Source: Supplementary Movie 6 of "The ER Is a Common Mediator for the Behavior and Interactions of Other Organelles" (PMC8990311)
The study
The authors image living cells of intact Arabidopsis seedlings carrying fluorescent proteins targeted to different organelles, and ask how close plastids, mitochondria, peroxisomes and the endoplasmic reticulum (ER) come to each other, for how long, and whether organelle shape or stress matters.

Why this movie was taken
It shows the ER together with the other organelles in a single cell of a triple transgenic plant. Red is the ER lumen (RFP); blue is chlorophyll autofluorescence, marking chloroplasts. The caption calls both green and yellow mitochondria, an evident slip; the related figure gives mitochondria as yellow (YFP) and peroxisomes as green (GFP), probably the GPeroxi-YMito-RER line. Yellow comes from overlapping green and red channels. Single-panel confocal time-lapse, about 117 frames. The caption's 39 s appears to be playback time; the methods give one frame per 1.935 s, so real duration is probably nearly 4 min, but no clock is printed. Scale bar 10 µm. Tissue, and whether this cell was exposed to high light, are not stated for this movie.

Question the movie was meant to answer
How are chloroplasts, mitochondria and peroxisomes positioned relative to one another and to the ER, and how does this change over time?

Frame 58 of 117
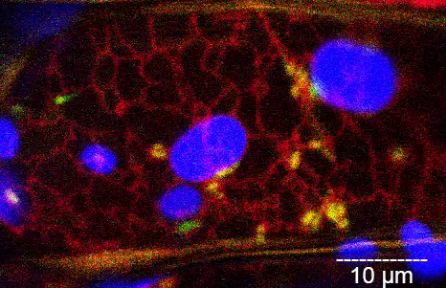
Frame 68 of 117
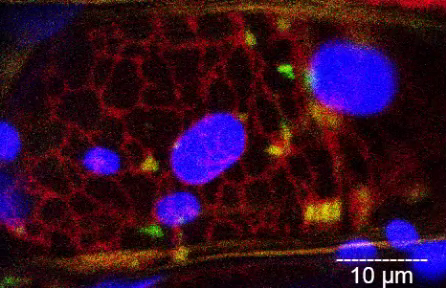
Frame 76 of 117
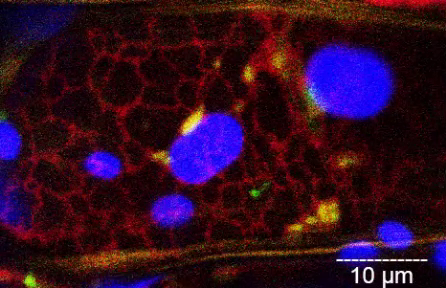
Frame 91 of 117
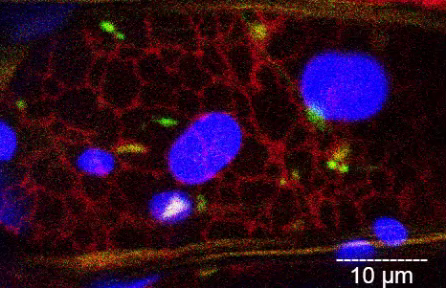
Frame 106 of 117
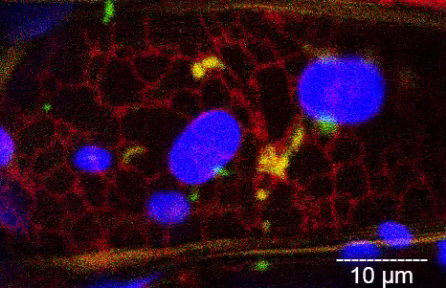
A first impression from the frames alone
A mitochondrion makes an out-and-back trip over two chloroplasts and seems to exit where it entered. Frames show a mitochondrion-like signal at the cell edge below the small chloroplast (67-68), on that chloroplast (70), at the end of the central one (73), on its upper edge (76-77), back at the end (80), on the small chloroplast (83-91), on its lower side (93), and a similar signal at the cell edge again (97). The notes describe the legs separately, but together they form a nearly palindromic path lasting about 56 s. Inference: a bidirectional track, or a surface-guided route joining the two chloroplasts, rather than random collisions. Actin tracks were not labelled, and identity at frame 97 is the weakest link.

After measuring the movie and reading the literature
One mitochondrion goes out and retraces its path
In one living Arabidopsis cell a single unusually bright mitochondrion travels about 12 µm from near the cell edge across one small chloroplast and along a second, stops, and comes back by nearly the same route; two faint spots appear along the outward route just before it.

What is untested comes first. Actin is unlabelled, the path was not matched to individual ER strands, its use by other organelles over the whole movie was not measured, and there is one event in one cell. The cause of the trip is therefore not shown.

The trip itself is real. An unusually bright yellow body, by the paper's colour code a mitochondrion, comes into view at the lower cell edge at frame 68, crosses the small chloroplast, reaches the left end of the central chloroplast at 73 and its upper flank at 76-77, and pauses. It returns by the left end (80) and the small chloroplast (82-92) to the edge (95-97). It is present in every frame 69-97 with nearly constant summed signal apart from contacts, so both legs belong to one organelle. Frames 94-97 are continuous while it fades, about 0.7 µm from the approximate entry point.

The return lies on average 0.6 µm, at most 1.2 µm, from the outward path up to frame 94, about one organelle width. It is not an exact mirror: the return is longer (17.9 against 13.3 µm), slower, lingers about 20 s on the small chloroplast and runs left of the outward line there. Scrambled walks rarely match this (0.02%), rotated copies more often (1.8%), and the case was chosen by eye in a confined space.

One addition to the first reading: faint puncta stand along the outward route in frames 66-70, just before the mitochondrion. They fit two small bodies moving ahead of it on a shared route, but the linking spans 3-4 µm per frame, they could be tips of an unseen extension, and none takes the return route.

The best account is reversal within a guided local corridor, with ER along it and probably actin, inferred from the paper's statement that movement here is actin dependent. Sliding in the ER cage, reversing flow and chance remain open. A single bidirectional filament, or a route whose purpose is to join chloroplasts, is not shown.

Reversals along a line seem ordinary: two plausible examples among three candidates inspected in Videos 1 and 2, and unverified survey hits with tighter retracing than this one, though shorter. No round trip over two chloroplasts was seen in the three movies opened.

The source paper does not describe or plot the trip in the text read or in Figures 1-5 and Supplementary Figure 1. The nearest result opened is reversal of mitochondria on actin cables in Arabidopsis root hairs. What remains new is one retraced trip over two chloroplasts: a clean example of a known kind. Actin, ER and photoconverted mitochondria imaged together would settle it.

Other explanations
1. Sliding in the ER cage around the chloroplasts (the first reader's surface-guided option): about 0.35 as a contributor, not exclusive of actin. For: it hugs the central chloroplast's flank, lined by ER. Against: the wall approach and the gap are crossed in a straight run; strand match not tested.
2. Reversing flow in a cytoplasmic strand: about 0.2. For: puncta precede the mitochondrion in the same direction. Against: the small yellow mitochondrion beside the path is not swept along, and the green peroxisome by the small chloroplast stays while the mitochondrion leaves in 92-97.
3. Puncta are tips of a thin mitochondrial extension: about 0.15. For: tapered leading tip at 70-71. Against: they are separate and several µm ahead, with no thread seen. If true, they are not independent evidence of a route.
4. Chance retracing in a confined space: about 0.15. For: chosen after viewing; geometry limits the routes; 1.8% of rotated copies fit as well; reversals occur elsewhere. Against: 0.02% of scrambled walks.
5. Different mitochondria on the two legs: about 0.03 (continuity and brightness). Brief mixing with the neighbour at 74-81 is not excluded.
6. Drift or display artefact: under 0.02; chloroplast drift is about 0.3-0.7 µm.

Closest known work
Nearest: PMC3953408 (opened, keyword passages). Arabidopsis root hairs with labelled F-actin: in 16 s of one movie 19 mitochondria turned on actin loops, 11 reversed on straight cables, 12 reversed without obvious bundles. Same: mitochondria reversing, often on actin. What is left as new here: one leg-by-leg retraced trip over two chloroplasts in a cell with labelled ER, and puncta on the outward route; no actin data.
PMC7935954 (opened, keyword passages): mesophyll mitochondria run on F-actin or wiggle at chloroplasts. Same: run, then linger at a chloroplast. Differs: no round trip joining two chloroplasts in the passages read.
PMC8990311 (source, opened): actin-dependent movement and ER enclosure; no such trajectory.
Not opened, openings only: PMC13012880, PMC8136767, PMC13680970.

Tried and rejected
Survey 1 used wrong scales for sister movies and missed the target; its counts are not used. Survey 2 did not list the target among the top runs shown and used a wrong scale for Video_2; not used. Survey 3 recovers the target (69-77-94; excursion 12.1, closure 0.57, retrace 0.60 µm), its longest run in the four movies, but it also lists other main-movie, Video_1, Video_2 and Video_3 runs of 5-10 µm, some with tighter retrace (0.10-0.44 µm), with duplicates across thresholds and mostly unverified. So tight retracing is not unique to the target. In the main movie one survey hit (58-66) mixed a mitochondrion and a peroxisome, and one Video_1 hit (42-47) was clutter. Rejected: two mitochondria, splicing, drift. Not done: ER strand matching, path occupancy over the whole movie, inspection of Video_3 candidates.

